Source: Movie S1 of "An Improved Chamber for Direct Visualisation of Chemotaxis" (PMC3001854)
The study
The authors describe a bridge chamber, the Insall chamber, for filming slowly migrating cancer cells. An inner and an outer well are joined by narrow bridges lying about 20-30 µm from an inverted cover slip that carries the cells. They test it with MV3 human melanoma cells.

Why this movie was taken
It is the control of a pair filmed at the same time in the same microscope incubator. Here both wells hold serum-free medium (SFM), so no attractant is added; in the partner movie the outer well holds 10% foetal bovine serum. Cells were plated on fibronectin-coated cover slips and kept in 0.1% serum for 4 hours before assembly. Single panel, phase contrast with a 10x objective, no fluorescent marker. The view is of the narrow bridge, the lighter vertical strip, with a well on each side. One image every 5 min for 12 h; printed clock 0 to 720 min. Scale bar 100 µm.

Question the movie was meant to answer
How do the cells behave and move over the bridge when both wells hold the same serum-free medium, and do they favour any direction?

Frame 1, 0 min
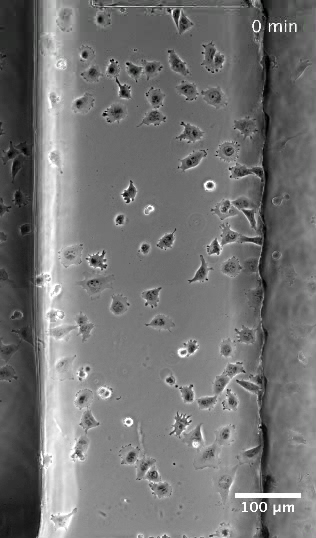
MV3 melanoma cells crawl by gripping fibronectin through integrins, pushing out actin-rich lamellipodia at the front and using myosin contraction to pull the rear free. Serum normally feeds this cycle: its growth factors and lipids such as LPA stimulate protrusion, and in other work on melanoma, LPA gradients steer cells. Here both wells hold serum-free medium, so the cells have no imposed gradient to read. The control asks how much they move on their own, and whether the bridge, its edges, residual flow or factors the cells release could bias them.

At the start the cells are attached but not aligned. Most have spread on the fibronectin, flat enough to show dark nuclei, and they lie singly or in small clusters across the bridge and in both wells. Many are ringed by short, dark-tipped spikes, probably retraction fibres or small protrusions left as edges drew back after low serum and handling, though one still image cannot separate retraction from extension. A few are elongated or triangular, pointing in different directions, so polarity exists without a shared axis. The scattered round, phase-bright cells are poorly adherent; they could be unspread, dividing or dying. Migration cannot yet be judged.

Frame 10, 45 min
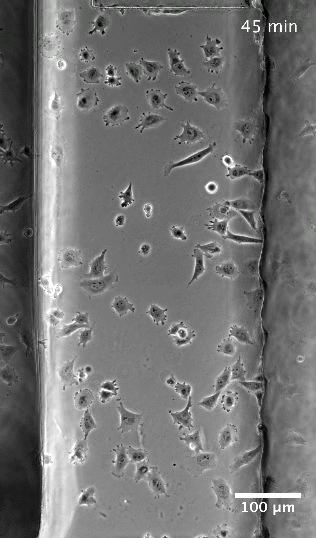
Without added attractant, the melanoma cells are already remodelling and crawling, but individually. One tapered cell with a trailing point moves roughly 15-20 µm in 30 min, until it meets a partly rounded cluster. Another stretches to roughly twice its length with little net displacement, so protrusion and adhesion are outpacing rear release. Many neighbours only reshape their edges, and no common direction emerges.

The round cells are not one population. A bright, unspread cell puts out thick arms within 10 min, then fills the gaps between them to become a flat, angular cell, probably as actin-driven protrusions engage fibronectin through integrins. Here at least some spikes are outgrowths, not just retraction fibres. A two-lobed round cell flattens into two spiky halves with a bright seam, most likely daughters re-spreading after division. A spread mid-bridge cell draws in and rounds by 20-25 min, then flattens again by 35 min as one spiky cell, so rounding need not mean mitosis. Near the bridge edge, another well-spread cell contracts and rounds up, perhaps entering mitosis, though detachment is possible. Another round cell stays unspread throughout.

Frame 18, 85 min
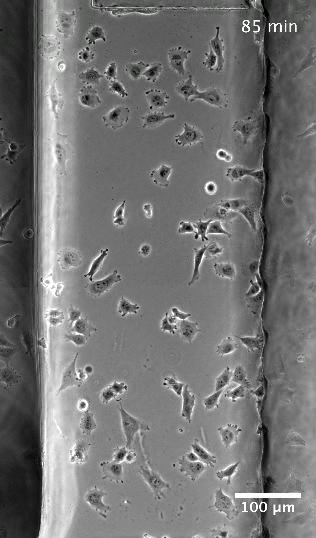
The bridge population continues its unguided crawling, and some cells round up or divide alongside it, so low serum has not stopped the cell cycle in every cell. The long spindle cell in the mid-bridge shows a crawling step: it reaches about 80 µm by 55 min, keeps a broad, thin lamella at one end, then draws its far end in by 75 min and gathers into a many-pointed cell at the lamella end. Its centre shifts about 50 µm in 40 min. Protrusion thus precedes rear release, as expected if myosin contraction finally breaks the trailing adhesions.

A round cell near the well-side edge elongates, then becomes two-lobed by 80 min. This may be cytokinesis, but the lobes are unequal, so a narrow-necked protrusion is also possible. Lower on the bridge, a spread cell shrinks into a bright sphere within about 10 min, probably mitotic rounding. The spiky pair on the lower left stays together as it spreads, supporting the reading of its members as daughters. Another close pair, on the upper left, separates, but its members were a tapered cell and a neighbour that had met, so contact rather than division explains it.

Near the edge, cells approach one another from opposite sides and cluster, perhaps through chance contact. Travel still shows no shared direction.

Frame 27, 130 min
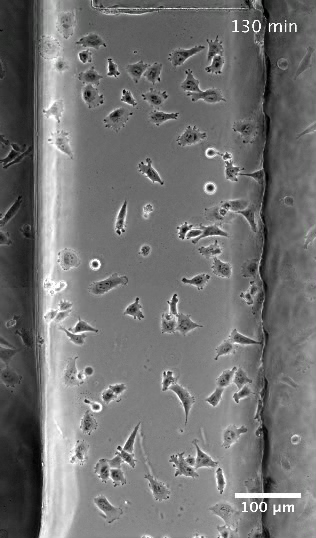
The melanoma cells keep cycling between elongation and contraction, and they move without a shared direction. The large triangular cell low on the bridge pulls in its long tip and side arm within 10 min, between 90 and 100 min, then narrows slowly into a spindle with little net travel. Fast shortening after a long-held shape fits adhesions giving way under myosin tension. A mid-bridge spindle likewise shortens by 100 min, then extends roughly at right angles to its old axis, so its polarity is not fixed. With no external cue, probably local Rac-driven protrusion and Rho-driven contraction reset the front.

Another spindle rounds into a bright sphere between 100 and 110 min and stays round, consistent with mitotic entry. The lower sphere noted earlier instead grows a narrow-necked lobe, and the two-lobed cell near the edge becomes a round body tethered to a smaller spiky one. Such unequal shapes leave division unproven; blebbing or uneven re-spreading remains possible.

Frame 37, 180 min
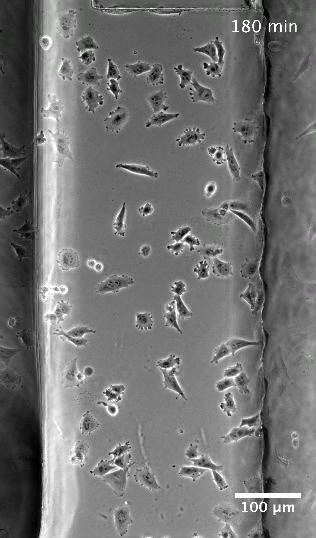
The melanoma cells show a full crawling cycle here, still without a common direction. In the lower cluster, a spindle first spreads a broad lamella opposite its long tip, between 130 and 145 min. It loses the tip only between 155 and 165 min, and the cell body ends up on the lamella side. This order suggests the front grips fibronectin before myosin tension frees the rear. A mid-bridge spindle crawls about 20 µm toward the left side of the bridge and lengthens to roughly 65 µm, while a triangular cell lower down loses its points and becomes ringed by spikes, so polarity is lost as readily as gained.

Division now has firmer support: the spindle that rounded near the left side of the bridge just after 100 min, and has stayed spherical for about 70 min, splits into two similar round bodies between 170 and 180 min, as in cytokinesis. The sphere on the right that has been unspread since the start only bulges and changes outline, so cleavage is not shown there. The round body tethered near the right edge flattens into a spiky cell, so it is viable and re-spreading. The narrow-necked cell stretches and shortens its arm, which leaves its division open.

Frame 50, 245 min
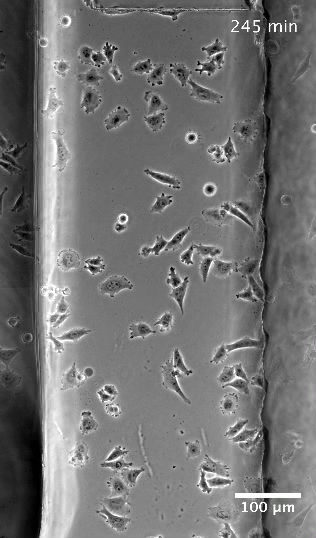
The melanoma cells continue dividing and crawling individually in serum-free medium, with no shared direction. Division now has its clearest evidence: the two round bodies near the left side of the bridge start to flatten by about 200 min and form a spiky pair, as expected of daughters rebuilding integrin adhesions after cytokinesis. The narrow-necked cell also becomes a two-lobed, re-spreading pair from about 205 min, some 2 h after it rounded, so mitosis or re-adhesion is slow in some cells. The sphere unspread since the start is still single. A spread cell higher on the bridge rounds up between 240 and 245 min, consistent with mitotic entry, and a mid-bridge spindle collapses into a sphere as quickly.

The spindle crossing the mid-bridge reverses. It had been moving toward the left side, but between 185 and 190 min it loses its leading end, which snaps back about 35 µm, and it then re-extends and advances the other way, its centre moving about 35 µm by 245 min. Adhesion release is fast and protrusion slow, and without a gradient the former rear can become the front. This cell travels across the bridge, whereas the large triangular cell moves along it, so persistence is individual, not collective.

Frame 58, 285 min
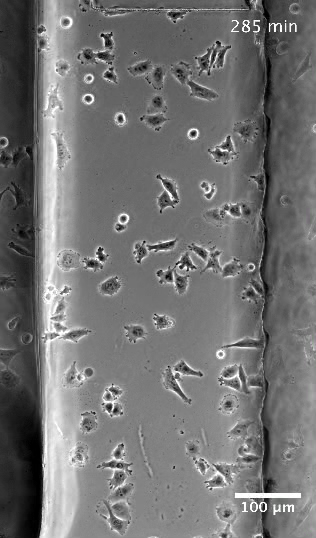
Rounding is the most active process in this interval. Three neighbouring spread cells on the upper left round up between about 265 and 280 min, each within 5-10 min, and others round up near the right edge. These are probably mitotic entries, with adhesions dismantled and cortical tension raised, though none of them has divided yet. In other cells, focal adhesions come apart at mitotic entry when CDK1-cyclin B1 triggers loss of the integrin activator kindlin (PMC9106588).

A bright sphere right of the mid-bridge spindle, round since the start of the movie, is still single at 250 min, has two lobes by 260 and is drawn out and pinched by 265, as expected when an actomyosin ring constricts. Its lobes then stay joined in a compact, irregular body, so cleavage has been attempted but is not shown to be complete.

Crawling remains individual. The mid-bridge spindle reaches the cell below it, collapses into a bent shape between 265 and 270 min, then re-elongates alongside it. Contact may have altered its protrusion, but rear release alone could explain this. Lower down, a tailed cell retracts its point and gathers in the opposite direction, so no shared bias appears.

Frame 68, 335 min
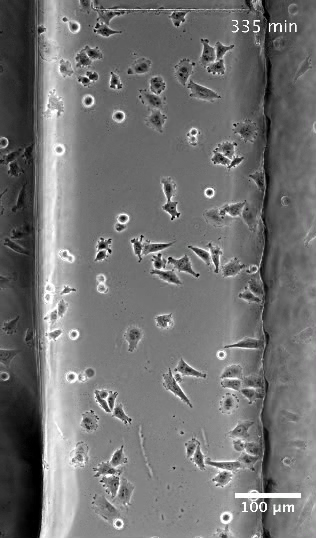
Mitosis dominates this interval. A spread cell left of mid-bridge loses its adhesions and rounds up between 285 and 290 min, stays spherical through 330, and has two lobes by 335, as expected of cytokinesis after about 45 min. Of the three suspected mitotic entries on the upper left, one becomes lobed by 315 min, also about 45 min after rounding, and then a spiky pair, while two stay round. The cell that rounded higher on the bridge at 245 min splits at 315, after about 70 min. A broad, flat cell near the left edge is spread at 310, round by 320 and briefly lobed at 335, but its cleavage is unproven. Several neighbours on that side round up between 300 and 320 min, so these cells still divide without serum in the wells.

The long-lived sphere right of mid-bridge shows two equal, joined lobes at 305-315 min and then becomes a single sphere by 325. Equal lobes that merge again fit a cleavage furrow that regressed, though strong blebbing is possible.

In the lower left, four compact cells flatten and lengthen, and one moves clear of the others, so crawling probably resumes as adhesions rebuild. No shared direction appears.

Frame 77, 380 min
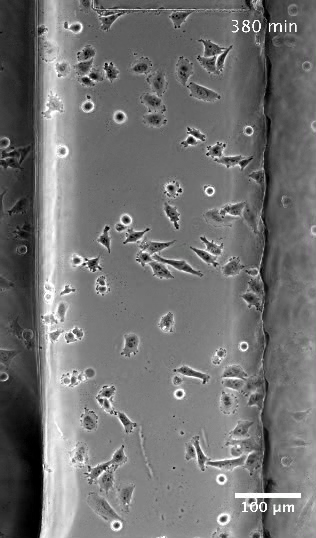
Division now turns over into re-spreading across the bridge. The two-lobed cell left of mid-bridge keeps smooth, round lobes at 340 min, puts out spikes by 350 and stays a compact pair, probably as daughters rebuild integrin adhesions. Two single spheres, one near each bridge edge, become lobed between 340 and 350, and a third lower on the left follows by 360. All three are spiky pairs by 380, supporting mitosis. They had been round for about 35 to 85 min. The flat cell that rounded near the left edge remains a single sphere.

New cells round up as others finish. The mid-bridge spindle followed since the start collapses between 350 and 355 min, while keeping a ring of spikes. The large lower spindle is still stretched at 365 and a bright sphere by 370, and a long cell at the right edge rounds between 350 and 365. Such quick collapse suggests adhesions released together as cortical tension rose.

One earlier spiky pair separates, its members leaving in opposite directions, while a central cell elongates to about 75 µm. Movement remains individual and undirected.

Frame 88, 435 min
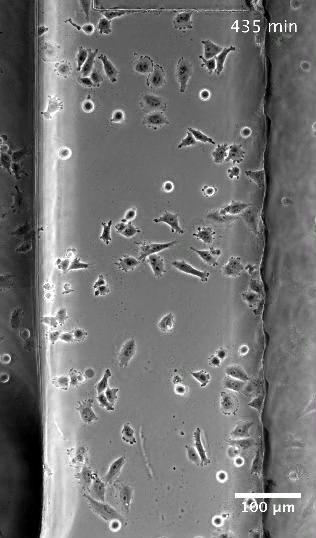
Cells are still entering mitosis while earlier daughters rebuild their adhesions. The spiky mid-bridge cell becomes a smooth sphere between 380 and 400 min and stays round. A long, flat cell near the top right collapses between 400 and 405, and a tapered cell at the lower right follows between 415 and 425, as expected if adhesions dissolve while cortical tension rises. The sphere near the left edge, round since 320 min, is two-lobed by 400 and its halves are re-spreading by 435, consistent with cytokinesis after about 80 min. The spiky pair on the upper right flattens into tapered, polarised cells.

Round cells are accumulating, because more enter than leave. Two spheres on the upper left have stayed round for about 150 min. That exceeds the 35 to 125 min taken by cells that divided so far, so mitotic delay or poor adhesion is likely, but late division is not excluded. The sphere right of mid-bridge that attempted cleavage starts to put out spikes at about 420 min while still single, so it is alive and re-attaching.

The long central spindle pulls its rear in by about 30 µm while its front gains little, and another spindle lower down halves its length. Myosin-driven contraction probably outpaces protrusion in both, and still no common direction appears.

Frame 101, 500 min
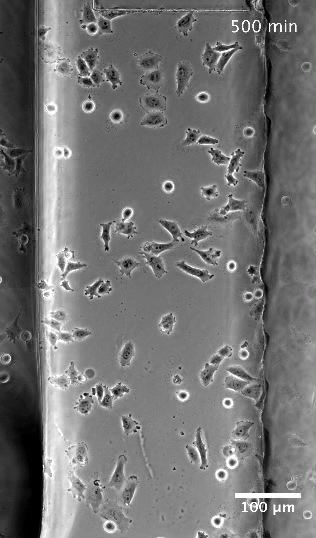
The melanoma cells are still dividing after eight hours without serum in the wells, and rounding remains much faster than re-spreading. A broad, spiky cell near the right edge stays flat until 470 min, draws in by 480 and is a bright sphere by 490. Another flat cell lower on that edge collapses between 490 and 500, as expected if adhesions dissolve while myosin raises cortical tension at mitotic entry. A sphere near the left edge is single at 480 and two-lobed by 485-490, consistent with cytokinesis, although it had been round since 320 min. Division can therefore follow more than 2.5 h of rounding, so the two upper-left spheres, round for about 220 min, could be delayed rather than permanently arrested.

The sphere right of mid-bridge that had tried to cleave flattens into one spiky cell by about 480 min. This fits exit from mitosis without division, or late attachment of a cell that had never spread.

The pair left of mid-bridge spreads gradually into two broader, spiky cells, probably as daughters rebuild integrin contacts. Toward the lower right, a triangular cell elongates and reaches another spiky pair, forming a chain of three, perhaps by chance contact. The central spindle shortens with little travel, and still no direction is favoured.

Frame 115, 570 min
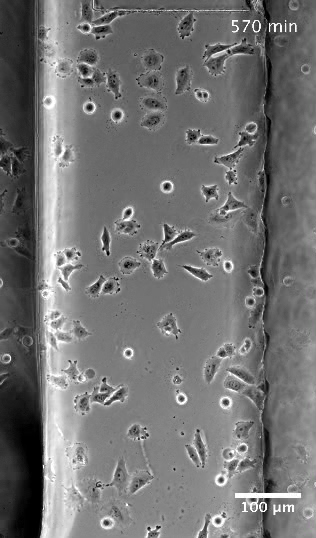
Mitosis and re-spreading still run side by side in the melanoma cells. The two-lobed cell at the left edge keeps round halves through 535 min, begins flattening by 545 and is a separating, spiky pair by 560, probably as daughters rebuild integrin adhesions. A sphere at the upper right becomes lobed by 525 and paired by 535. One near the lower right edge is lobed by 510, and its products spread into dark, spiky cells by 570. A flat oval cell low in mid-bridge becomes a sphere between 525 and 535, a likely mitotic entry. The teardrop cell nearby only draws out and shortens a point, so division is not shown there, and the two upper-left spheres remain undivided.

Crawling is mostly reshaping. In the lower left, one spindle's broad leading end narrows to a point, while its neighbour fans out sideways and turns across the bridge, consistent with local protrusion resetting polarity. No common direction emerges.

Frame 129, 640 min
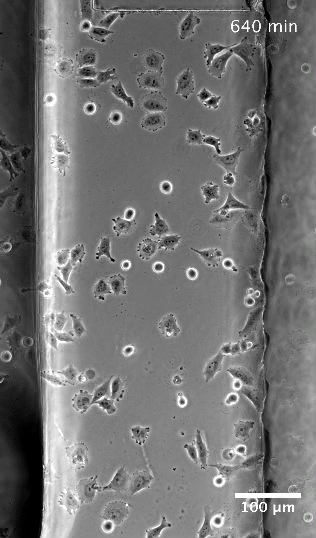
Mitotic entry comes in a local burst here. Two flat mid-bridge cells, one spiky and one spindle-shaped, become bright spheres between 570 and 580 min, and an oval neighbour follows between 605 and 615, probably as adhesions dissolve and cortical tension rises. The first two are still undivided after about 60 min, which is within the spread of 35 min to more than 2.5 h seen so far, so division remains possible. A solitary sphere below them turns oval at 640, possibly entering anaphase.

Earlier divisions meanwhile finish. The upper-right pair flattens into two dark, spiky cells. The two-lobed body near the lower right edge, which comes from a cell that rounded at about 360 min and became lobed only around 555, spreads into a chain with its neighbours, consistent with rebuilt integrin contacts. The rounded cell on the right of mid-bridge grows only a small, narrow-necked lobe, which fits blebbing or a protrusion better than equal cleavage.

Among crawling cells, a central spindle shortens into a compact cell between 615 and 630, while an upper-left cell elongates and leaves its cluster. Movement remains individual, with no favoured direction.

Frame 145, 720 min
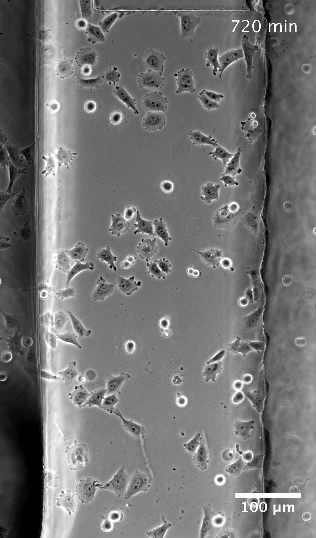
The mid-bridge burst of rounding now proves mitotic: all three spheres divide, though not in step. The middle one is lobed by 655 min, the right one by 665 and the left one only by 705, so each has been round for about 80 to 95 min. The middle pair is dark and spiky by 695, probably as integrin adhesions rebuild, while the right pair stays compact. The solitary sphere below was not in anaphase: its small lobe comes and goes, fitting a bleb. A spiky cell nearby and a triangular cell near the right edge round up between 680 and 695, probably entering mitosis.

Many rounded cells have not followed this course. Besides the two upper-left spheres, undivided after about seven hours, at least eight others in view have been round for three hours or more, so rounding is outrunning division and re-spreading. Mitotic delay, weak adhesion or declining health could each explain this.

In the lower bridge, a compact cell elongates after 680 and reaches the cluster above by 720, perhaps by chance. Over 12 hours without a gradient, the melanoma cells reshape, divide and crawl individually, with no evident directional preference.

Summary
MV3 melanoma cells crawl by gripping fibronectin with integrins, probably pushing out actin-driven protrusions and freeing the rear by myosin contraction. With serum-free medium in both wells this cycle ran individually for 12 h, and spread cells typically moved only 5-6 µm net in an hour. Protrusion usually came before rear release: one spindle kept a broad lamella while it drew in its far end between 55 and 75 min, and another cell spread a lamella at 130-145 min before losing its opposite tip by 165. Fronts were not fixed. A mid-bridge spindle lost its leading end between 185 and 190 min and crawled back the other way.

Division ran alongside crawling. Cells rounded within about 5-10 min. In 16 cells followed to two lobes, the round stage lasted from 35 to about 195 min, with a median near 80 min. Probable daughters rebuilt adhesions slowly, as spiky pairs. One clear sequence ran from rounding just after 100 min, through splitting at 170-180 min, to re-spreading by 245 min. Many rounded cells never divided in view, so round cells on the bridge rose from about 1 in the first half hour to about 15-18 at the end.

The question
With the same serum-free medium in both wells, the cells stayed motile and many still divided, but they favoured neither well. In automatic tracks of spread cells, mean drift across the bridge was about -0.5 µm per hour (95% interval -1.5 to 0.4), and moves longer than 8 µm in an hour split 76 toward one well and 92 toward the other. The same tracking of the serum partner found drift of about 4.3 µm per hour toward the serum (3.1 to 5.5), with 145 moves toward it and 45 away. So the test can detect steering, and neither the bridge nor flow imposed a comparable bias here. A bias of about 1 µm per hour could still be missed, and this is one movie of each kind. In later chamber experiments, other melanoma cells in uniform serum-free medium were also healthy and moved randomly; growth factors raised their speed without steering, whereas LPA did steer them (PMC4196730).

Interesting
1. Round cells accumulate here but not in the serum partner filmed alongside, where the bridge holds about 2-6 throughout. By 720 min at least ten have been round for three hours or more, including two upper-left spheres since about 280 min. I am confident of the build-up but not its cause: mitotic delay, weak re-adhesion or dying. Shared handling makes illumination alone an unlikely reason, but serum lack needs repeats. Histone-GFP would show condensed chromosomes, a viability dye would show death, and adding serum late would test rescue.

2. One sphere right of mid-bridge is round from the start, pinches at 260 min, shows two equal lobes at 305-315, is a single sphere again by 325, and flattens into one spread cell by 480-720 min. Cleavage followed by furrow regression is likely, which would leave a cell with doubled DNA; blebbing in a poorly attached cell is the alternative. A chromosome and furrow marker would decide. A different cell that rounded and re-spread singly at 15-35 min warns that rounding alone does not prove mitosis.

3. Four flat cells near the top form a column at 500 min that is still there at 720 min, while spindles elsewhere move. They may adhere too strongly, or contact may suppress protrusion. I am moderately sure they are static. Paxillin-GFP and lower fibronectin density would separate these explanations.

